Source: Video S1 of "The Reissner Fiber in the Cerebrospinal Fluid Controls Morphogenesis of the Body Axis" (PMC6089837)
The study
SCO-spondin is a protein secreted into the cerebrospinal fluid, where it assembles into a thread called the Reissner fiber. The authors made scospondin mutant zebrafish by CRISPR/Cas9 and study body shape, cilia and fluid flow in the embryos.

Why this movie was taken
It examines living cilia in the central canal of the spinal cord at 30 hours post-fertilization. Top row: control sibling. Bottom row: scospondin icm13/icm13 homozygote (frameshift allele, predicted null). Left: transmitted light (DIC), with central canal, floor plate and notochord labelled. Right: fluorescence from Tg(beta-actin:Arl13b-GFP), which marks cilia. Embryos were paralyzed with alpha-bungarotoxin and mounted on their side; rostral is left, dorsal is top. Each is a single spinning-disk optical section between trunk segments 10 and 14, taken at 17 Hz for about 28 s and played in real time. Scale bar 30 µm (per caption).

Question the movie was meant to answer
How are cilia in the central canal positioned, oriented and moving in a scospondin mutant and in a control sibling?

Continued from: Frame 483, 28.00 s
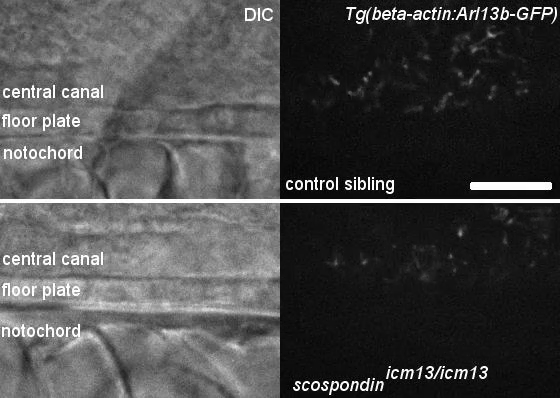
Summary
The central canal is a cerebrospinal fluid-filled lumen whose floor plate cells carry motile cilia. In zebrafish embryos these cilia are known to drive fluid flow [PMC6989091]; dynein probably powers the bending seen here. At 0.00 s both embryos already have Arl13b-GFP-positive cilia in the canal, and by 0.46 s these change shape between exposures while other cilia in the same section stay fixed. In the control, a floor plate cilium cycles through flat, upright and hooked profiles with its distal part caudal, and it still does so at 28.00 s; its caudal neighbour flickers at a different apparent rhythm, so each beats on its own. In the mutant, a central group passes through star (11.91 s), low wave (16.09 s), loop (21.84 s) and crossing (28.00 s) outlines, probably because several beating cilia overlap one straight, rostrally tilted profile that stays almost still throughout. Just caudal to it, a caudally leaning cilium recurs from the first seconds to the end (1.45, 15.68, 19.17, 22.13 and 27.59 s). Neither embryo shows lasting change in ciliary position or tilt. Cilia thus form and beat for about 28 s without SCO-spondin.

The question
The movie answers this partly. Motility is clear: ventral cilia beat from stable positions in both embryos throughout (compare 0.00, 11.91, 21.84 and 28.00 s). Position is broadly similar, with cilia along the ventral canal and further dorsally in both; fewer appear in the mutant, but one section cannot establish a loss. For orientation, control floor plate cilia lean caudally, and at least two beating mutant cilia do too: the recurring one (22.13–22.71 s) and a low one on the rostral side of the central group (11.33 s). One little-moving mutant profile tilts rostrally, but its base is unresolved, so it need not be a floor plate cilium. One embryo per genotype sampled at 17 Hz cannot show that frequency or tilt is normal, and flow is not imaged here. Later work describes cilia motility and fluid flow in scospondin mutants as normal [PMC7591253].

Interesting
1. Some cilia away from the apical floor plate surface move: the control's dorsal hook breaks up and re-forms (3.25–3.31 s, 11.33–15.39 s). Sparse, caudally tilted motile dorsal cilia have been reported at this age [PMC6989091], and if these are the same they would oppose the ventral flow locally. Fairly sure of movement, unsure of the cell type. Test: faster volumetric imaging with membrane and cell-type markers.

2. Two neighbouring control floor plate cilia sometimes rise together (22.31 s) and sometimes do not (25.04 s), and over the whole recording their tilts are uncorrelated. Independent beating is the simplest reading, though sampling this slow could hide weak hydrodynamic coupling. Moderate confidence. Test: imaging above 100 Hz with phase analysis, then altering fluid viscosity or ablating one cilium.

3. The mutant's straight, rostrally tilted profile barely moves while its neighbours beat. It could be an immotile or dorsally anchored cilium of another canal cell, which I favour, or a floor plate cilium with disturbed polarity and motility. Low confidence for the second. Test: sparse ciliary labelling with a basal body marker, measuring tilt and motility in many mutant and control embryos.

